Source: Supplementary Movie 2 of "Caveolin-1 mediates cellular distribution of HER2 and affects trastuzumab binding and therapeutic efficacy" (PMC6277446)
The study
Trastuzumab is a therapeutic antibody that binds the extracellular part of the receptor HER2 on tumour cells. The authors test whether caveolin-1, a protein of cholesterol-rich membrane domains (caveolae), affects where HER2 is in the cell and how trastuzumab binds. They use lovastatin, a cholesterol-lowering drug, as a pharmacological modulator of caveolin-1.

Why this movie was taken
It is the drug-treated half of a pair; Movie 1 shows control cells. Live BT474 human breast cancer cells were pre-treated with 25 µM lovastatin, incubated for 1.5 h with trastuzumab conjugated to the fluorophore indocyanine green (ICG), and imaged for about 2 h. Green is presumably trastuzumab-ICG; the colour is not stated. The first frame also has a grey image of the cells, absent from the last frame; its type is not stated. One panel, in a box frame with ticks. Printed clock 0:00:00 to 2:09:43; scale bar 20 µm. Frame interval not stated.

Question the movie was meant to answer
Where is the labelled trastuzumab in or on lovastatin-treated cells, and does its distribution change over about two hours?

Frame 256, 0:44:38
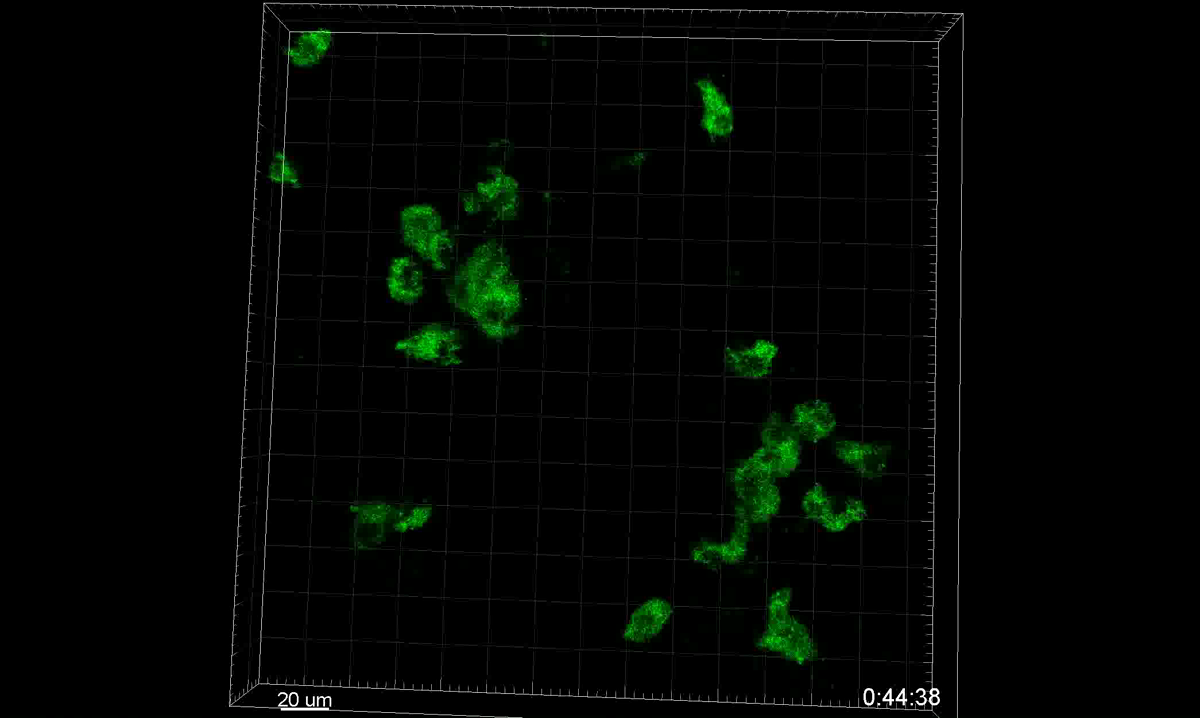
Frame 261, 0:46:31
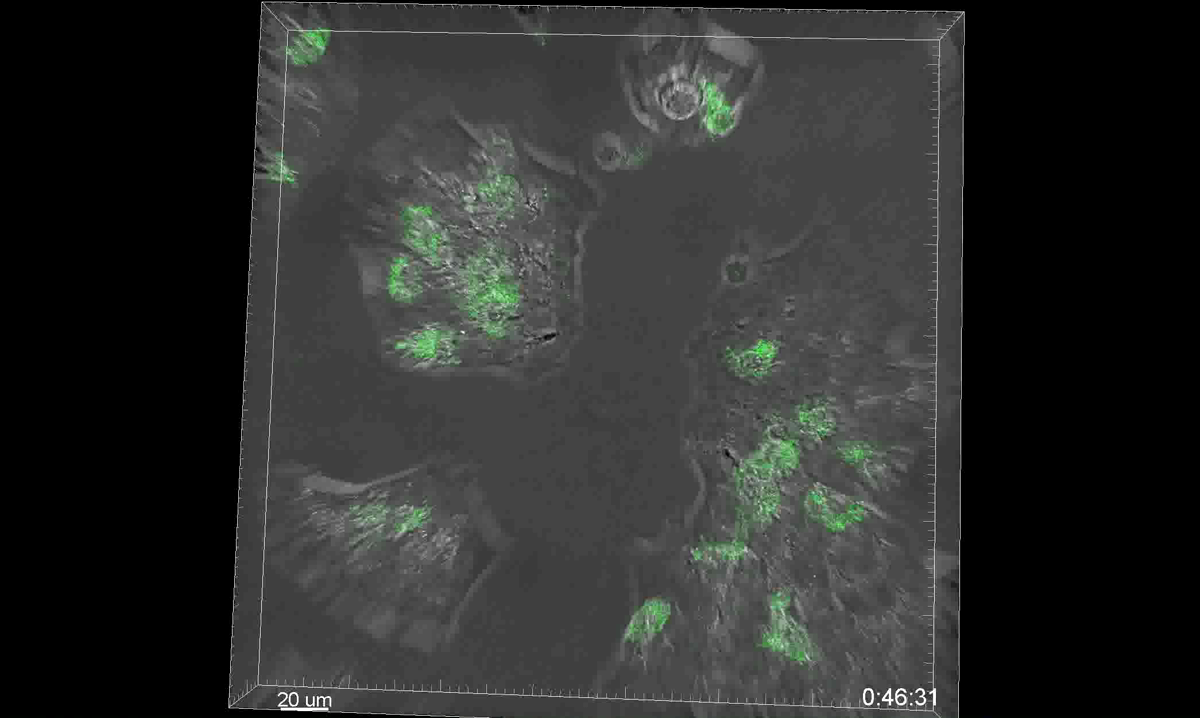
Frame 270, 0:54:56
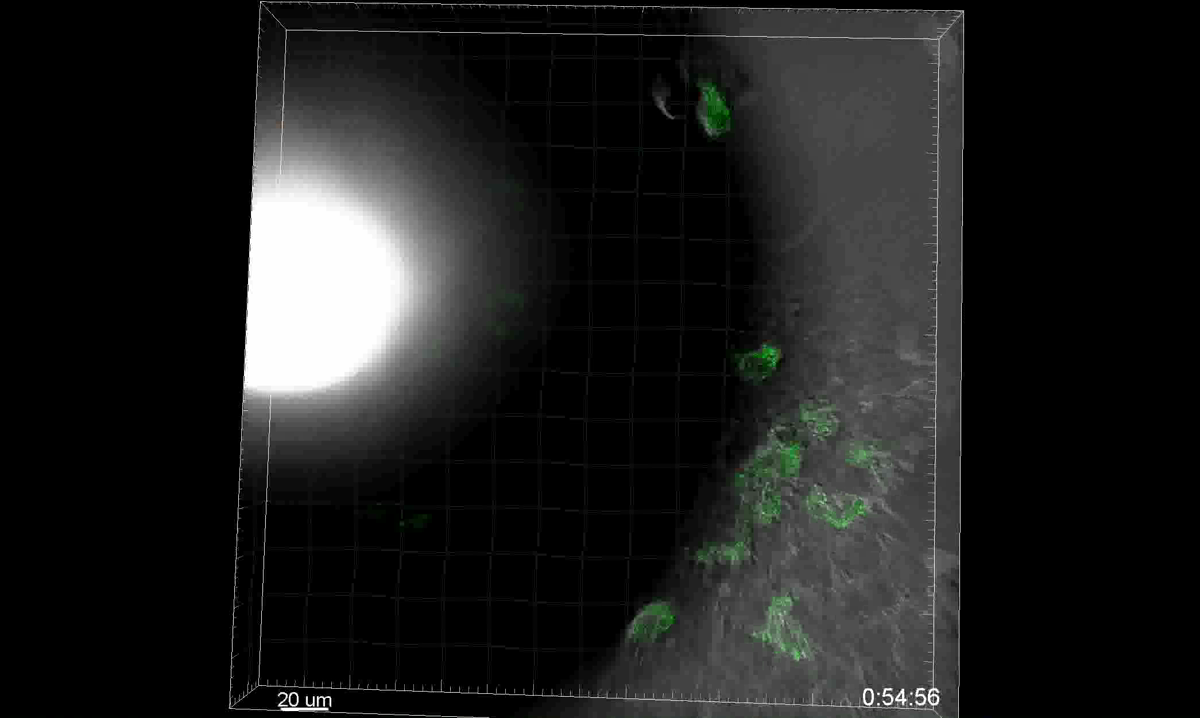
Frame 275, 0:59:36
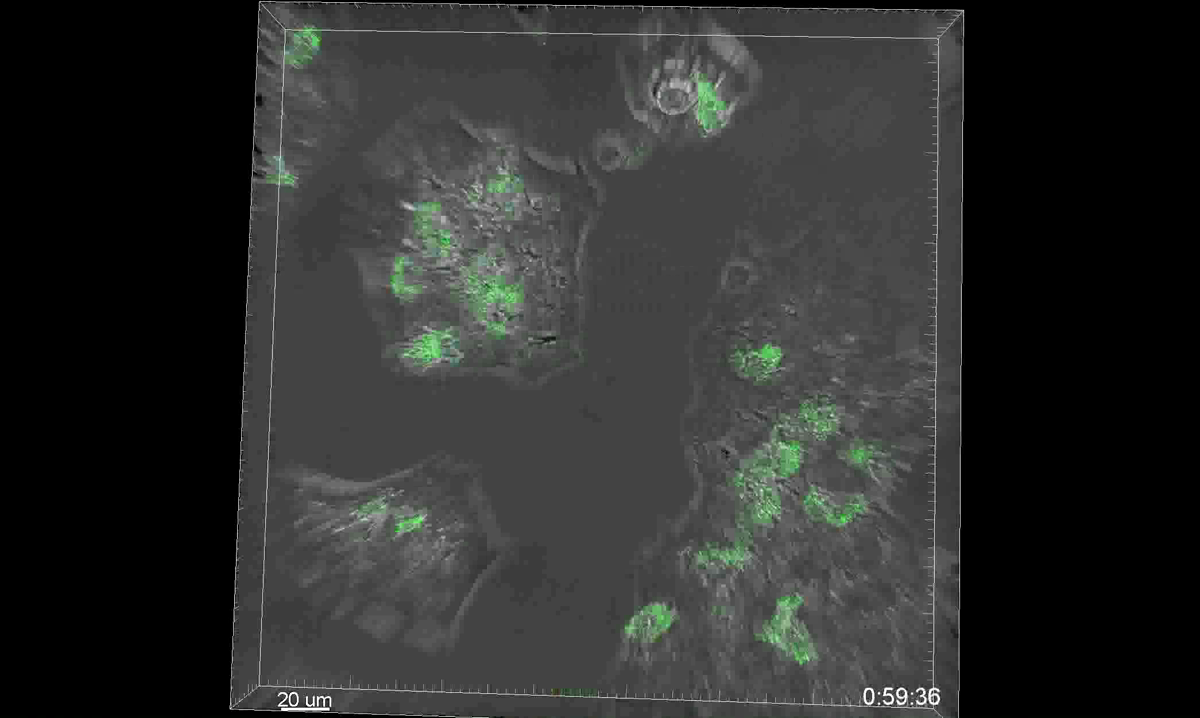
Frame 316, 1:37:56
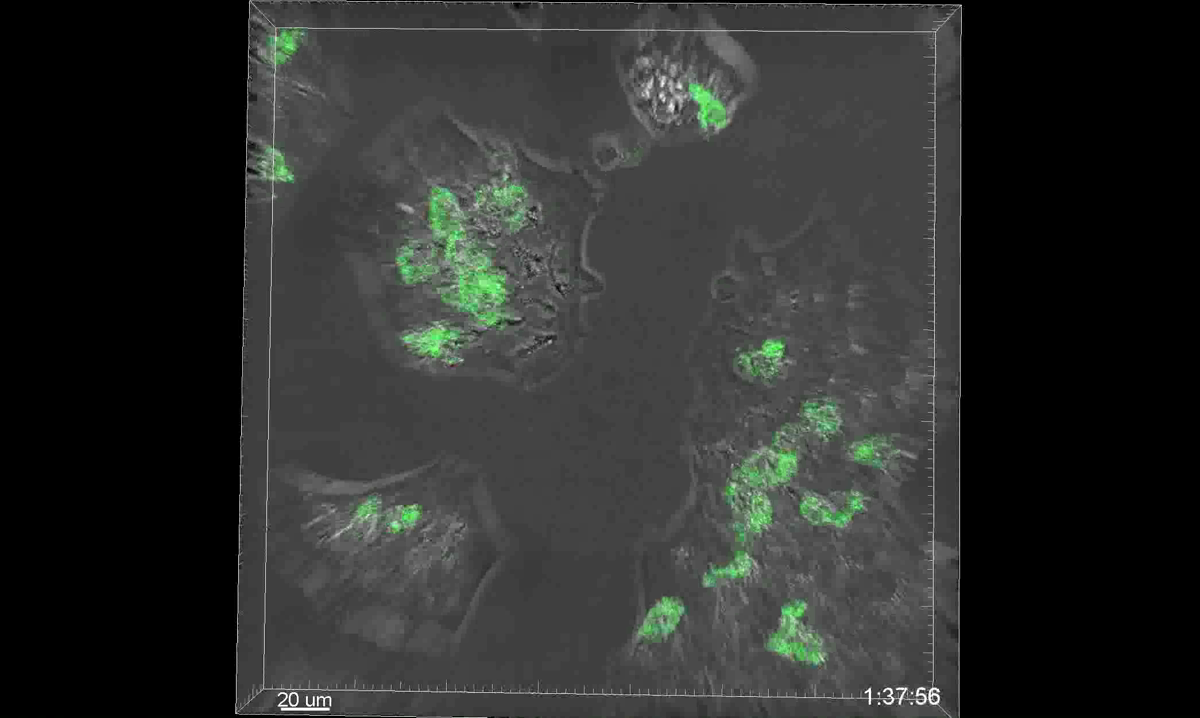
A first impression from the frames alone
Trastuzumab-ICG signal rises together in most loaded cells after about one hour, without spreading to the dark cells. Seen: the antibody signal is clearly stronger in the same cells at 1:41 and 2:09 than at 0:45, with both views unmasked; the earlier notes put the gain at about half. The rise comes after 1.5 h of loading plus about an hour of imaging, and dark neighbours stay dark. Notes report little change in the untreated companion but a shared dip near 1:54, so the two fields probably share instrument conditions and a global laser drift is less likely. Inference: continued binding to HER2 retained or newly delivered at the surface after lovastatin, antibody remaining in the medium, or dequenching of ICG after antibody is unpacked or degraded. Established: ICG fluorescence depends on concentration and environment. Main confound: the gain seen under the overlay follows the obstruction at about 0:55, so focus or light collection at this field may have changed.

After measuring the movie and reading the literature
Antibody glow brightens after an hour, cause unresolved
In one film of statin-treated breast cancer cells the labelled-antibody signal rose about 1.5 times in all nine cell regions while the untreated film stayed nearly flat, but both films share large brightness swings and one field of each cannot show whether cells or optics caused the rise.

The paper argues that lovastatin keeps HER2 and trastuzumab at the tumour-cell surface. The first reader saw the antibody signal grow after about an hour of imaging in treated cells.

The growth is there. All 9 treated regions are brighter at 1:41 than at 0:45, by a median of x1.46, using clean keyframes in views without the grey overlay; three dark patches stay dark. The single control film changes x1.07 in total green, with 1 of 4 groups rising clearly.

The evidence against a simple biological reading comes first. The signal moves in jumps: 8 of 9 regions fall between 1:20 and 1:31, and 9 of 9 fall to x0.77 near 1:54. The control dips at nearby times, so these swings are instrumental. At 0:55 an object blocks green light over the left island and dims a cell outside its shadow, so it was in the fluorescence path. The control, which the paper's assays say internalises more, does not brighten, though known ICG activation predicts that it should unless already finished.

There is also evidence against an optical explanation. The ten quiet minutes after the object are a compression artefact and prove nothing. But at the first clean keyframe, 1:08, the treated field is up only x1.11, near the control's x1.06. Against time-matched control samples, the treated excess is about 1.05 at 1:08, 1.3-1.4 from 1:20 to 1:51, and 1.5-1.6 after 2:00 (my arithmetic). A step at the obstruction does not describe that. Gains also differ between regions far more than in the shared dip, and grey sharpness is unchanged. Drift of focus or light collection confined to this field remains possible and could not be tested.

The nearest opened paper reports that trastuzumab-ICG is quenched, weak in HER2-positive cells at 1 h and strong at 6 h; another ties activation to internalisation. A statin-delayed entry is described for T-DM1. What would be new is only a late rise seen after lovastatin and not in its control, from one field each. The source paper's four figures, the supplementary figure showing this kind of binding and the passages read contain no such time trace.

I put cell-borne signal gain at 45%, field-specific optics at 40%, and cell shape or crowding at 15%. Seen: the rise, the shared dips and the treated excess. Untested: mechanism, location, drug effect and repetition. The claim covers nine regions in one movie, no wider group.

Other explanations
(a) Field-specific change in focus or light collection, including after the object that crossed at 0:55-0:59; about 40%. For: the object removed nearly all green from the left island (343 to 2-4) and dimmed cell L, whose grey image looked normal (72 to 56), so it lay in the fluorescence path. Whole-field swings of 14-24% occur. Against: at the first clean keyframe afterwards the gain is only x1.11, close to the control's x1.06, and regions G, J and K had gained only 1-3% on the overlaid frame before (3 of 9). Treated signal was already up 9% from frame 244 to 256, before the object (control 5%). Grey sharpness did not change (0.030-0.031), though a stack projection is a weak focus test.
(b) Cells rounding, crowding or entering the field; about 15%. For: left-island cells merge and the left-edge cell's visible area grows by about half. Against: isolated cells K and L, areas up 8-10%, gain about x1.5.
(c) Global laser or detector drift alone: explains the shared dips, not the excess over control.
(d) Display rescaling or codec alone: excluded as full cause; the gain appears within the overlaid stretch and at keyframes.

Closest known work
Nearest: PMC12846978 (opened, passages): quenched trastuzumab-ICG, about 19.6-fold regain with SDS, weak at 1 h and strong at 6 h in HER2-positive cells. Same: the conjugate and a rise over hours in cells. Differs: another cell line, no statin, separate time points. Left as new: a continuous rise in lovastatin-treated BT474 with a nearly flat control, in one field of each.
PMC3446396 (opened, passages): trastuzumab-ICG dequenches 50-fold with detergent; activation attributed to internalisation.
PMC9085816 (opened, passages): lovastatin keeps T-DM1 at the surface at 1.5 h, intracellular at 24 h, with more pHrodo signal. Same: delayed entry with statin. Differs: gastric cells, other conjugate, end points.
PMC6722142 (not opened, listing only): model of trastuzumab-induced HER2 internalisation in SKBR3.

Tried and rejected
My first reading, that the obstruction mainly caused the rise (60%), was weakened by the time-matched control test: after it the field gained only about as much as the control, and the excess came later. My first claim that the fall after 1:20 was peculiar to this field was also wrong; the control dips then too. Using every frame as a time point: rejected, because stacks update every 5-6 frames and predicted frames lose green. The post-obstruction plateau: rejected as codec loss. Halo (0.117 to 0.059 in treated) might mean sharper optics, but mask threshold and view angle also changed; texture rose in both movies: inconclusive. The control overlay correction assumes attenuation changes linearly with grey level. Cannot be run here: raw stack sums, reference beads, washout, acid strip, replicate fields.

